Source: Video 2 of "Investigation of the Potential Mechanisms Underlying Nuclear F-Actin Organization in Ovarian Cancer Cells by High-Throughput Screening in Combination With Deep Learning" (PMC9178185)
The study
The authors look at actin in the nuclei of human ovarian cancer cells, using cell lines, spheroids and patient tumour sections, and screen kinase inhibitors with automated imaging and deep learning to ask what regulates nuclear filamentous actin (F-actin).

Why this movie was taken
It is part of the basic description of nuclear actin over time in living cells. SKOV3 cells stably express nAc-citrine (green), an actin-binding chromobody fused to the fluorescent tag citrine and a nuclear localization signal, so the green marks nuclei and reports actin inside them. No other marker is shown, and no drug treatment is mentioned. Single panel, taken on a high-content screening imager, one image every 5 min for about 42 h, played at 10 frames per second. No clock or scale bar is visible in the frames supplied.

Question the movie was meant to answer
How does the nuclear actin signal in individual SKOV3 cells behave over time?

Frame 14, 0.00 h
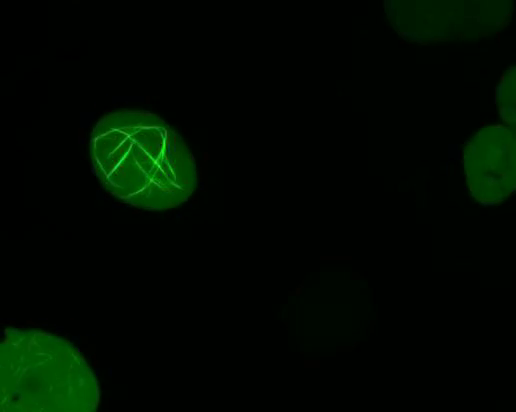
Each SKOV3 nucleus holds its own pool of actin, which can stay monomeric or polymerise into filaments. In other mammalian cells, importin-9 brings actin in, although whether cofilin helps or competes is disputed [PMC12485787], and exportin-6 with profilin carries it out, while nucleators such as formins and Arp2/3 build filaments linked to serum-response transcription, DNA repair and nuclear expansion after mitosis. The nAc-citrine chromobody is confined to nuclei, so its even glow is free probe plus probe on dispersed actin, whereas lines mark places where filaments concentrate it. The movie asks whether each nucleus keeps its filament state over many hours or changes it.

The cells start in different states. One oval nucleus has already assembled long, mostly straight cables that cross one another, with some bending along its margin. They are probably bundles, since they are thick and stand out strongly from the diffuse pool. The large nucleus at the lower left contains only short, fine filaments, and its dark gaps are probably nucleoli. The nuclei along the right side show no clear filaments. Reporter level alone does not explain this, because the large nucleus has a diffuse glow at least as strong as the cabled one yet lacks cables. The probe may still help stabilise filaments, and one frame cannot show whether they are growing or persisting.

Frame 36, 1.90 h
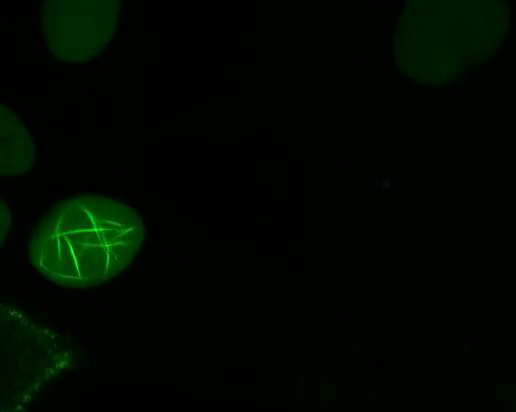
The large cell at the lower left builds up nuclear actin and then apparently enters mitosis. Its fine filaments multiply from 0.00 to about 1.4 h, when strands cover more than twice the earlier share of the nucleus, while a dark cleft opens across it. At 1.73 h the nucleus is deeply split, still carries filaments, and a faint angular cell outline appears beyond it; by 1.82 h the nucleus is gone, leaving a dim angular area edged with bright puncta. Probably its nuclear envelope broke down, freeing the chromobody to bind cortical actin; envelope rupture remains possible. Filament build-up just before breakdown also occurs in zebrafish embryos, where nuclear F-actin peaks at prophase [PMC10214854].

The cabled cell keeps its actin framework for most of two hours while it migrates. Its long cable and shorter crossing cables hold their layout through 0.60 h, then fade at about 0.95 to 1.30 h as the nucleus leaves focus while the two neighbours crowd past, so this is not disassembly. A dented nucleus beside them, almost certainly the same one, shows a similar layout at 1.56 h. By 1.90 h it is oval again, and its main cables and long axis have turned together, as expected if the bundles move with the nucleus. The passing pair gain no clear filaments, so these states look cell-specific.

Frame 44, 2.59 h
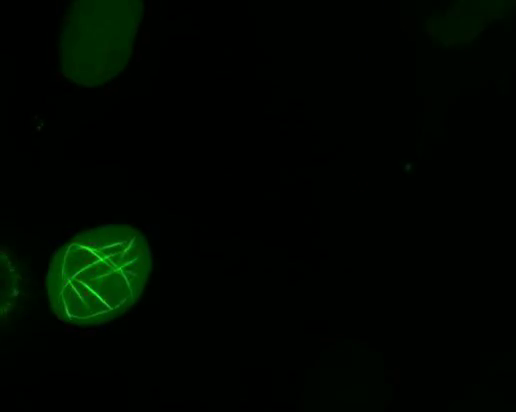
The cabled nucleus turns nearly as a rigid body, carrying its actin with it. From 1.90 to about 2.25 h its main cable swings roughly 35 to 40 degrees counterclockwise, crossing cables keep their angles to it, and the long axis turns too; it turns a little further by 2.42 h, then swings back to about 30 degrees from its start by 2.59 h. In other cells, cytoplasmic dynein and actomyosin turn nuclei through envelope linkers, so the torque here is probably external. The bundles seem embedded in or attached to the nuclear interior. Marginal cables dim and then reappear in similar places by 2.51 h as the main cable dims, which suggests tilt or focus more than new assembly, though some remodelling is possible.

The neighbour at lower left pulls in its angular edge and by 2.16 h shows a curved, punctate rim. This strengthens mitotic rounding, with released chromobody on cortical actin, but a dying cell could also retract, and no division is seen. The nucleus at the top still lacks filaments.

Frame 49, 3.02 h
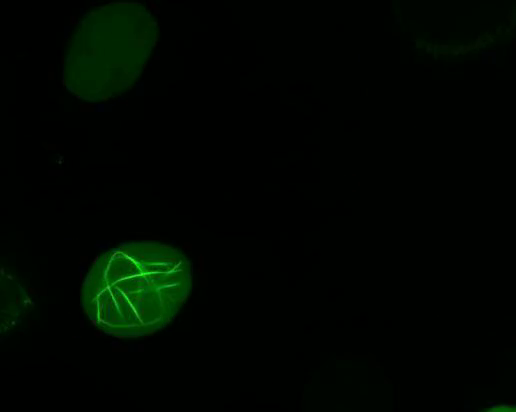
A second cell, at the top right, now appears to repeat the change seen earlier in the large left-hand cell. At 2.59 h its chromobody still fills a dim nucleus-shaped patch. By 2.68 h that patch is gone, replaced by a broad, faint area with a weakly labelled angular edge, which pulls in to a smooth arc by 3.02 h. Sudden dispersal followed by rounding favours mitotic nuclear envelope breakdown, with released probe marking cortical actin, but no chromosomes or division are seen. The left-hand cell's curved rim becomes pointed by 2.94 to 3.02 h, perhaps re-spreading after mitosis, although no daughter nucleus is visible.

The cabled nucleus travels about a third of its length toward open space and turns clockwise by roughly 15 degrees, partly undoing its earlier swing. Most cables keep their relative angles. The far end of one descending cable fades at 2.94 h along with part of the lower marginal cable, so tilt is likelier than selective disassembly. The nucleus above still lacks filaments.

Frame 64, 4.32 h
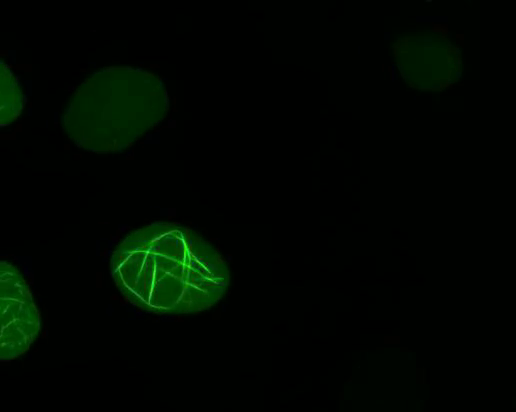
Two cells now appear to leave mitosis. The left-hand cell, which lost its nuclear signal by 1.82 h, still has a punctate cortical rim and a dim interior patch at 3.20 h. By 3.46 h the rim has almost gone and a compact bright nucleus has formed, as expected when a resealed envelope re-imports the chromobody. This weakens the cell-death alternative. By 4.06 to 4.32 h the nucleus contains many short, fine filaments. In other mammalian cells, actin polymerising after mitosis helps daughter nuclei expand, so this may be the same process. The nucleus that appears above it, equally bright, could be its sister.

The top-right cell probably divides. Its broad rim folds inward at 3.54 h, and at 3.63 h it has become a ring about 60 percent as wide with another rim fragment beside it, as expected if a furrow has cut off one daughter. That ring opens out from 3.72 h as the cell re-spreads, and a small, dim nucleus forms by 4.15 h without visible filaments. Both gaps in nuclear signal last roughly 1.5 h.

The cabled nucleus turns about 40 degrees clockwise, nearly all by 3.72 h, keeping its cable layout. Its marginal cable fades and returns in place, supporting tilt or focus over disassembly.

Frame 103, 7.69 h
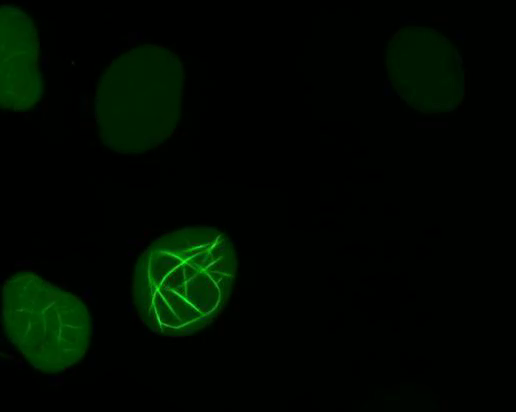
The recently divided cell at lower left thins and reorganises its nuclear actin network. Short filaments still crowd its nucleus through about 5 h; strands then cover a smaller share of it, about half the 4.32 h value by 6 h, and by 7.69 h the survivors are fewer, longer central strands, some apparently joined or branched. The diffuse glow falls only slightly and the remaining strands stay sharp, so net depolymerisation is likelier than probe loss, though joining of filaments, nuclear growth and focus may contribute. This thinning about 2.5 to 3 h after the nucleus reformed fits a temporary post-mitotic network. Its possible sister above also keeps only faint lines.

The top-right nucleus expands by roughly half in area without visible filaments, so thick bundles seem unnecessary for that growth, but its weak reporter could hide fine ones.

The cabled nucleus rounds up and swings about 65 degrees counterclockwise in all, mostly in steps before 5.6 h and between 5.96 and 6.40 h, then nearly stops. Its recognisable layout survives; the descending cable now curves around a dark zone, probably a nucleolus. These bundles clearly outlast the post-mitotic filaments.

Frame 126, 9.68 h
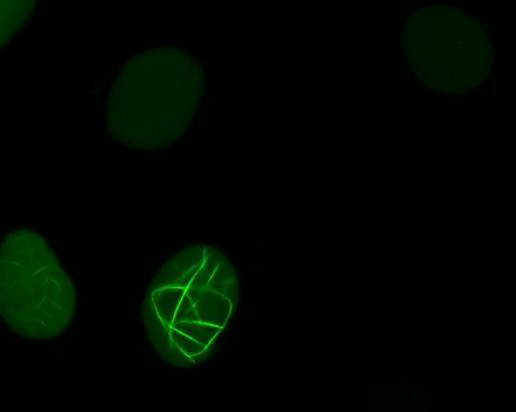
The cabled cell makes another fast nuclear turn, and its long-lived actin bundles go with it. The framework holds nearly still until about 9 h, then swings roughly 20 to 30 degrees counterclockwise by 9.33 h and stops as the nucleus lengthens again. The main crossings survive, so the bundles probably move with the nuclear interior. The main cable turns slightly less than the lower fan, so the framework may also bend as the nucleus changes shape. A few peripheral spurs weaken or blur; tilt or focus could explain this as well as local disassembly.

In the recently divided cell the remaining filaments rearrange instead: branched strands at 7.69 h give way to fine arcs and a small loop, perhaps around a nucleolus. Some actin therefore persists about six hours after the nucleus reformed, so the post-mitotic network thinned but did not vanish. Continued turnover is likely, although nuclear tilting may also reveal different strands.

The top-right nucleus enlarges a little more, still without visible filaments, and the possible sister migrates almost out of view.

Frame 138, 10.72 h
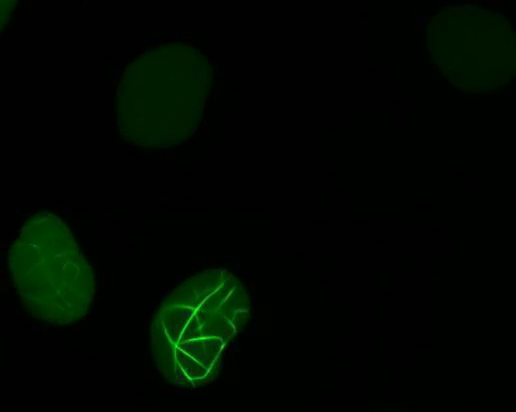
The cabled cell's nucleus is now being deformed locally, and its actin framework bends with it. A dent appears on the side facing open space by 9.85 h, deepens by about 10.37 h and persists. The cable that followed that margin as a smooth arc folds inward, then looks kinked and interrupted by 10.72 h, and the upper strand of the fan curves near the dent. The cables are therefore flexible and probably tied to the nuclear periphery, but too sparse or compliant to keep the nucleus oval. No labelled neighbour presses there, so the cell's own cytoskeleton is a likely cause, though an unlabelled cell or organelle could also push. The gap may be breakage, or strand ends out of focus.

The main cable swings slightly counterclockwise, then about 20 degrees clockwise, while the main junctions survive.

In the recently divided cell the small loop lasts the full hour as other strands fade, so some residual filaments are more stable than my turnover reading implied. The upper and top-right nuclei still lack filaments.

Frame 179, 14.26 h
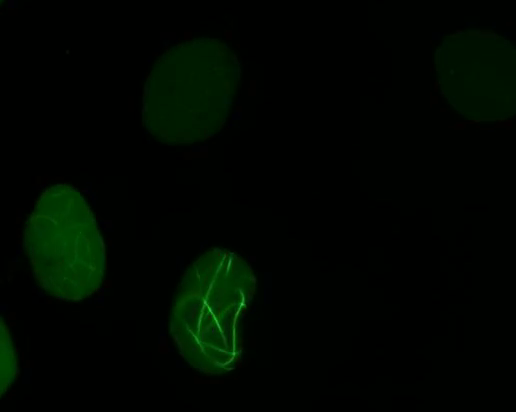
The cabled cell keeps its long actin bundles, but its framework now looks more like a three-dimensional cage than a flat array. At 11.93 h extra upper cables sharpen while the neighbouring nucleus blurs. From 12.53 h a descending strand strengthens as the fan's crossbar weakens, and at 13.05 h the earlier pattern partly returns. Such alternation points to strands at different heights entering and leaving focus, not repeated disassembly. The dent eases around 11.3 h, then deepens again, and by 14.26 h a nearly continuous cable follows it. This weakens my breakage reading, although repair is possible. The nucleus also rocks back and forth, ending about 20 degrees counterclockwise, so the forces on it probably fluctuate.

In the recently divided cell, the small loop elongates by 11.32 h, widens by 12.53 h, then appears as open arcs. Thin actin therefore remains nearly 11 h after nuclear reformation, probably through slow remodelling, with tilt contributing. The upper and top-right nuclei still show no clear filaments.

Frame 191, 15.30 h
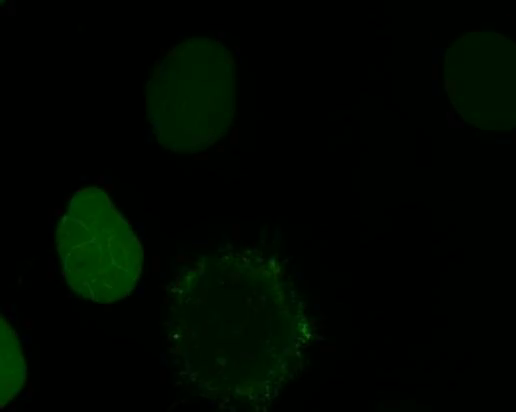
The cabled cell has probably entered mitosis, ending its long-lived nuclear actin framework abruptly. The strongly dented nucleus still holds bright crossed bundles at 15.12 h. At 15.21 h its envelope has apparently failed: the probe has spread through a dim area wider than the nucleus was, edged with puncta, yet two short, straight pieces of bundle remain inside. By 15.30 h those pieces are gone too, and a punctate rim with fine outward spikes encloses the cell. In U2OS cells, overexpressed nuclear actin likewise moves to the plasma membrane and its protrusions during mitosis [PMC4110419]; the spikes are perhaps filopodia or retraction fibres. Lethal envelope rupture remains possible until a nucleus reforms.

The brief survival of bundle pieces shows that freed probe can still mark them, so most bundles probably disassembled within about five minutes of envelope breakdown and the rest within five more, perhaps cut by cytoplasmic severing factors, although rounding out of focus could hide remnants. The cable along the dent is largely lost from view at 14.60 h, but other strands dim and recover by 15.12 h, so focus explains this better than gradual dismantling.

The recently divided cell moves toward it, and its nucleus develops a shallow notch and a blunt lobe. Its thin, branched filaments persist, one arcing inward from the notch.

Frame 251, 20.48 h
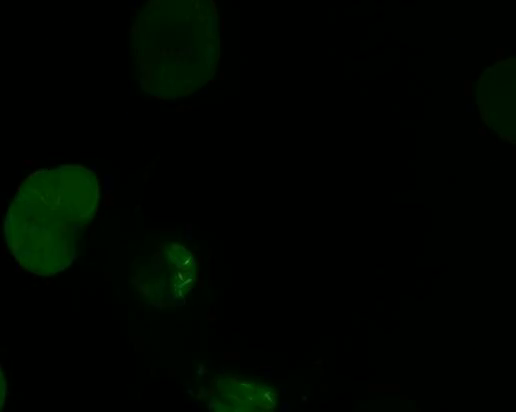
The cabled cell divides and rebuilds nuclear actin in both daughters, which rules out lethal envelope rupture. Its punctate cortical rim shrinks to about half its width by 17.02 h, as the cell rounds and its contact area probably contracts. Two separate rims appear by 17.72 h, and compact nuclei have re-imported the chromobody by about 18.2 h as the upper daughter spreads and extends a protrusion. The lower daughter's nucleus shows bright short filaments by about 19.8 h, and both contain them at 20.48 h. The parental framework was therefore not inherited intact, but a strong tendency to polymerise actin may be. In U2OS cells overexpressing nuclear actin, filament-bearing cells were not seen to pass through mitosis [PMC4110419]; here even thick bundles did not prevent it. Whether these rods are transient post-mitotic actin or the start of new cables is not yet clear. The upper daughter's signal is crescent-shaped beside a dim patch, perhaps a tilted or lobed nucleus.

In the earlier-divided cell, a hooked filament becomes a loop by 17.89 to 18.75 h, perhaps around a nucleolus, then weakens. By 20.48 h its nucleus is deeply indented on the side facing the daughter, with only faint strands left; local pressure or cytoskeletal force could do this, with tilt hiding filaments.

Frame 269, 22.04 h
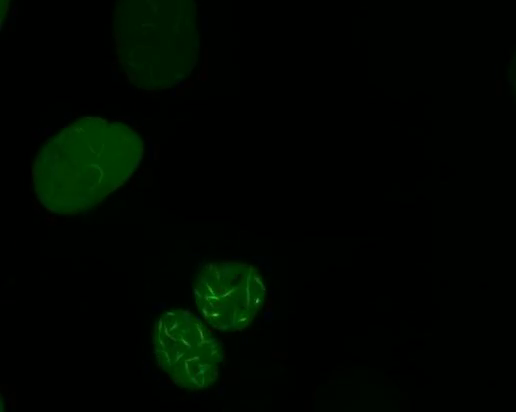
Both daughters of the cabled cell are building up their nuclear actin. In the upper daughter, signal fills in around a dark cleft by 20.74 h and forms a rounded nucleus by 21.52 h, so the earlier crescent was the in-focus part of a lobed or tilted nucleus. Its short rods give way to longer strands by 21.78 h, some meeting in a V, probably through elongation or bundling, although flattening into focus must add to this. The lower daughter's nucleus holds many short, curved filaments as it moves up beside its sister. More than three hours after reformation, neither shows the thinning seen in the earlier-divided cell by that age, but neither has rebuilt the parent's long crossed cables.

The upper nucleus, smooth until now, gains thin actin strands. An oblique line and short pieces appear by about 21.5 h, and crossing and lower strands recur in the same places to 22.04 h. Its reporter level is unchanged, so this is probably new polymerisation, although the dim, perhaps indented zone that fades beforehand leaves refocusing as an alternative.

The earlier-divided cell migrates away and its deep indentation relaxes by about 21.0 h, so that deformation was reversible. Its hooked filament is clear again, so tilt or focus probably hid it, and thin actin persists over 18 h after reformation.

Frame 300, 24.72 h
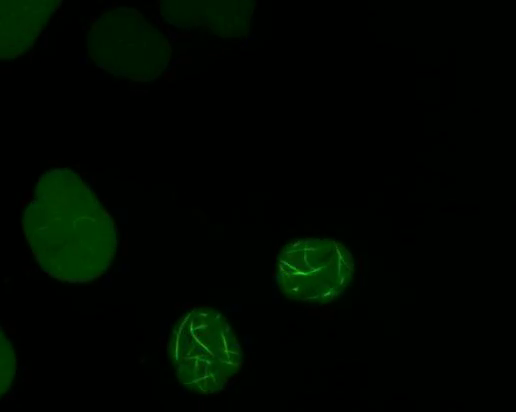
The upper cell divides, and its newly formed nuclear strands are not rebuilt in its daughters. Its nucleus bends at 22.12 h with strands still inside, then disperses by 22.21 h, probably at envelope breakdown, leaving a faint cortical rim that rounds by 22.90 h and becomes two rims by 23.42 h. Strand assembly shortly before this fits filament build-up at mitotic entry, as in zebrafish embryos [PMC10214854]. Two dim nuclei re-form by 23.85 h, with a spot between them that may be the intercellular bridge, and then expand as smooth, even glows. Their reporter is nearly as strong as the mother's, in which strands showed, so comparable strands are probably absent; post-mitotic growth again seems not to need thick bundles.

The cabled cell's daughters separate but keep abundant actin more than six hours after nuclear reformation. Their crowded short rods give way to fewer, longer strands, including a marginal arc and a sinuous central strand in the lower nucleus from 23.85 h. Elongation, bundling or joining probably contributes, along with flattening. Cabled mother and cabled daughters match, but the upper cell's state changed across division, so inheritance is at most partial.

The earlier-divided cell's nucleus briefly lobes, then turns counterclockwise; its hooked filament turns with it, suggesting it is anchored inside.

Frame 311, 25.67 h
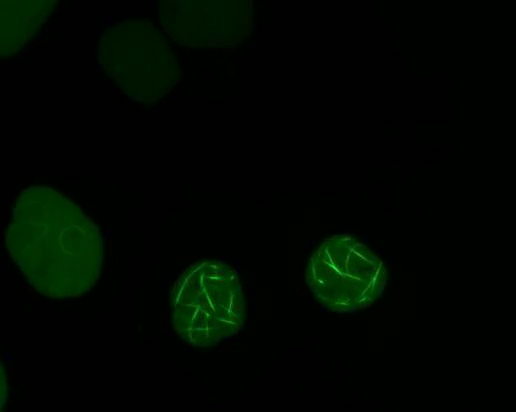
The cabled cell's daughters are now carrying their actin as durable frameworks. In the upper daughter, the forked central strand, hook and marginal cables turn together by about 30 to 40 degrees clockwise, mostly between 24.89 and 25.15 h, and then hold their angles as the nucleus rounds and broadens. The brief fading at 24.89 h is probably tilt or focus, because the same strands return. The lower daughter moves quickly after 25.32 h, yet keeps its marginal arc, central strand and lower crossbars. About seven hours after nuclear reformation, this network is settling rather than thinning, with the parent's mechanical behaviour already restored.

In the earlier-divided cell, the hook alternates with a nearly closed ring, clear by 25.67 h, beside a second faint arc. The quick switching suggests that one curved filament, probably wrapped around a nucleolus, is coming into focus, rather than assembling anew. The two filament-free daughters drift together and remain smooth.

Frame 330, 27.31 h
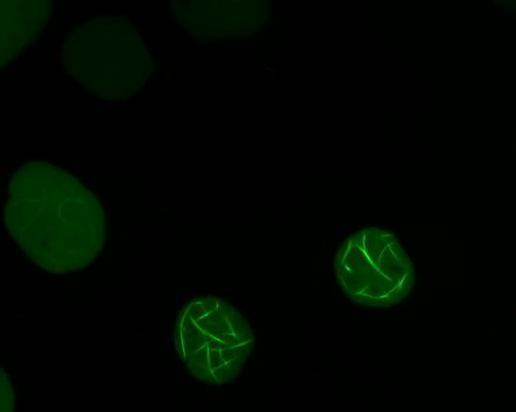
The cabled cell's daughters keep their actin frameworks about 9 h after their nuclei reformed, and the external forces on each nucleus now reverse direction. The upper daughter's nucleus swings about 40 degrees clockwise by 25.93 h, returns past its starting angle by 26.79 h, then swings clockwise again, with its forked strand and marginal spot moving together. Its sister turns the opposite way, about 40 degrees counterclockwise by 26.01 h, swings half of that back, and ends about 30 degrees counterclockwise, so the torque is set within each cell.

The actin is also consolidating. In the upper nucleus, the kinked, forked strand becomes a longer smooth curve, with the fork nearer one end, and lower marginal pieces form a more continuous arc. Bundles zippering or joining could do this, although tilt contributes. In the lower nucleus, one crossbar now reaches a blunt corner of the outline; it may be propping or attached to the envelope there.

In the earlier-divided cell, the ring opens into a fainter hook again. The two filament-free daughters move apart, still smooth.

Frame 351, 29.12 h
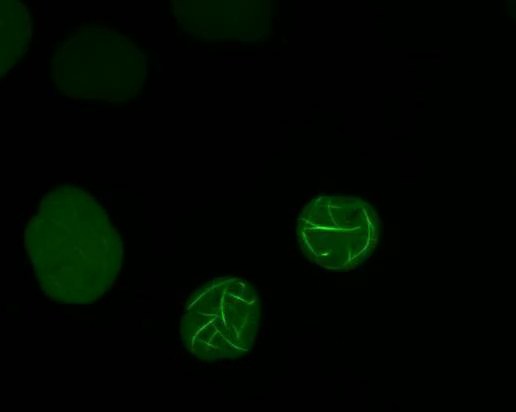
The cabled cell's daughters keep their actin frameworks more than 10 h after their nuclei reformed, even as each nucleus is turned hard and independently. The lower daughter swings roughly 40 degrees clockwise between 27.57 and 27.91 h, then holds, its marginal arc, central strand and crossbars moving together. Its sister rocks counterclockwise, reverses clockwise by 28.26 h, then turns about 60 degrees counterclockwise by 29.12 h, carrying its main strand, marginal spot and long arc. Such reversals fit fluctuating cytoskeletal pulling, probably through envelope linkers. Both networks dim at 28.52 h while other nuclei blur, then reappear in the same layout, so this is a focus change.

The lower daughter's blunt corner softens although its crossbar survives, weakening my propping idea. Its sister's main strand looks straighter, perhaps through released bending or tilt.

In the earlier-divided cell, the hook fades to faint traces as shallow marginal notches appear; slow disassembly or tilt could explain this. The dim upper nuclei remain smooth.

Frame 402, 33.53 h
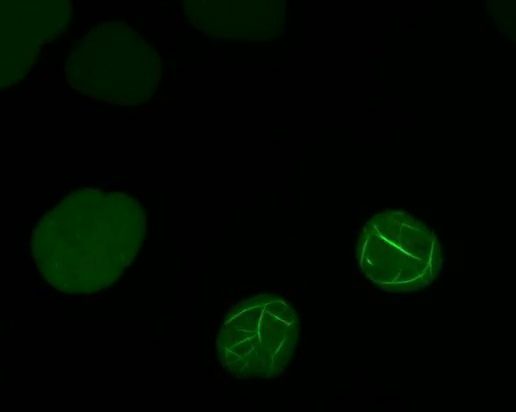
The cabled cell's daughters still hold their actin frameworks about 15 h after their nuclei reformed, about as long as the parent's was followed. The upper daughter's nucleus turns about 35 degrees counterclockwise by 29.81 h, pauses, swings roughly 75 degrees clockwise between 30.59 and 31.37 h, then drifts further before turning partly back. Its main strand and marginal spot keep their relation throughout, so even large reversals of torque do not dismantle the bundles. Its lower margin now carries a longer, smoother arc, probably from continued joining or bundling, with tilt contributing.

The lower daughter rocks less. Its marginal arc and central strand persist, but its lower crossing strands fade by 33.53 h, so far within the range of earlier focus changes.

In the earlier-divided cell, the hook does not return in over four hours, despite nuclear turning and reshaping. This favours slow disassembly over tilt. Its reporter glow persists, and its outline becomes notched again, so deformation does not require visible filaments. The dim upper nuclei remain smooth.

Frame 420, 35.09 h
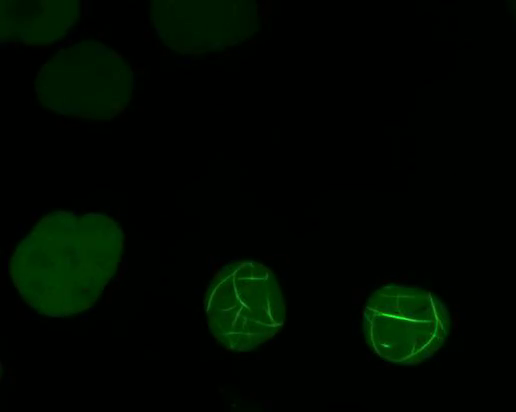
Both daughters of the cabled cell hold their actin frameworks more than 16 h after their nuclei reformed. The upper daughter migrates down to its sister's level while its nucleus turns slightly counterclockwise, swings back, then turns about 30 degrees counterclockwise between 34.31 and 34.57 h. The main strand, marginal spot and long arcs turn together. The lower daughter's nucleus turns about as far in the same direction but more gradually, so the forces still look set within each cell.

In the lower daughter, strands blur at 34.57 h and sharpen again by 34.83 h, with lower crossing pieces visible once more, so focus or tilt probably explains their earlier fading. Two strands now meet at a pointed corner of the nucleus. This modestly revives my idea that bundles attach to or prop the envelope, although the cell's cytoskeleton could also shape the corner.

The earlier-divided cell still shows no hook after another 1.5 h, strengthening the case for disassembly. Its notch shallows and then deepens again, so the nucleus remains under fluctuating deformation without visible filaments.

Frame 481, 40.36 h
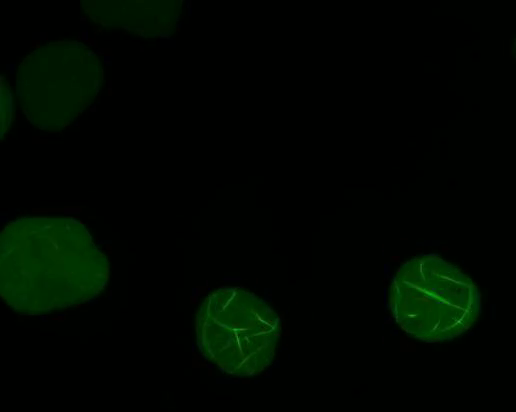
The daughters' actin frameworks have now lasted over 21 h since their nuclei reformed, longer than the parent's was followed, and neither daughter has re-entered mitosis. The upper daughter's nucleus turns slightly counterclockwise by 35.95 h and holds nearly still until 39.49 h, then swings about 25 degrees clockwise by 40.36 h. The marginal spot turns less than the main strand and a curved strand appears above it, so the nucleus probably also rolls.

The lower daughter turns about 45 degrees counterclockwise by 36.81 h, then partly back. Its pointed corner, with two strands meeting there, turns with the framework. That favours bundle attachment to the envelope over a corner shaped by a fixed external force, although a cytoskeletal link moving with the nucleus could do the same. Its marginal arc dims late, probably through focus or tilt.

In the earlier-divided cell, the side facing the lower daughter dims and pulls in at about 39.2 to 40.1 h, probably a reversible indentation like the one at 20.48 h, since it fills again by 40.36 h. Short, faint streaks appear near the upper margin from 39.93 h, after some ten hours without clear strands, so sparse filaments persist or are reforming. The dim upper nuclei remain smooth.

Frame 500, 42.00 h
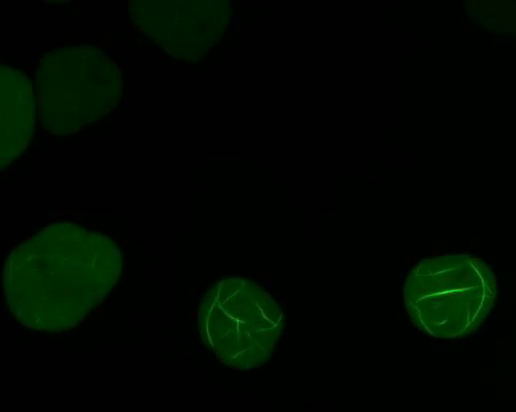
Both daughters of the cabled cell reach the end of the recording with their actin frameworks intact, more than 23 h after their nuclei reformed. The upper daughter's nucleus swings about 25 degrees counterclockwise by 40.62 h, undoing its last turn, then creeps perhaps 10 degrees further. Its main strand, upper strand and marginal spot turn together, while separate marginal pieces appear as one long arc from 40.88 h, through joining or a roll into focus.

The lower daughter barely turns. Its marginal arc returns strongly by 40.88 h, confirming that the late dimming was focus or tilt, and two strands still meet near the softened corner.

The earlier-divided cell regains visible nuclear actin. From about 41.1 h a curved strand near the upper margin and a short, straight one by the notch sharpen, and by 41.83 h strands cover about three times the share of the nucleus they did at 40.88 h, close to the level at 25.67 h. Renewed polymerisation is likely, perhaps as the next division nears, although a roll into focus could contribute. The upper nuclei remain smooth.

Across the movie, then, nuclear actin state lasts many hours in some cells but can rise before mitosis, is lost from view when the envelope breaks down, and is rebuilt in some daughters but not others.

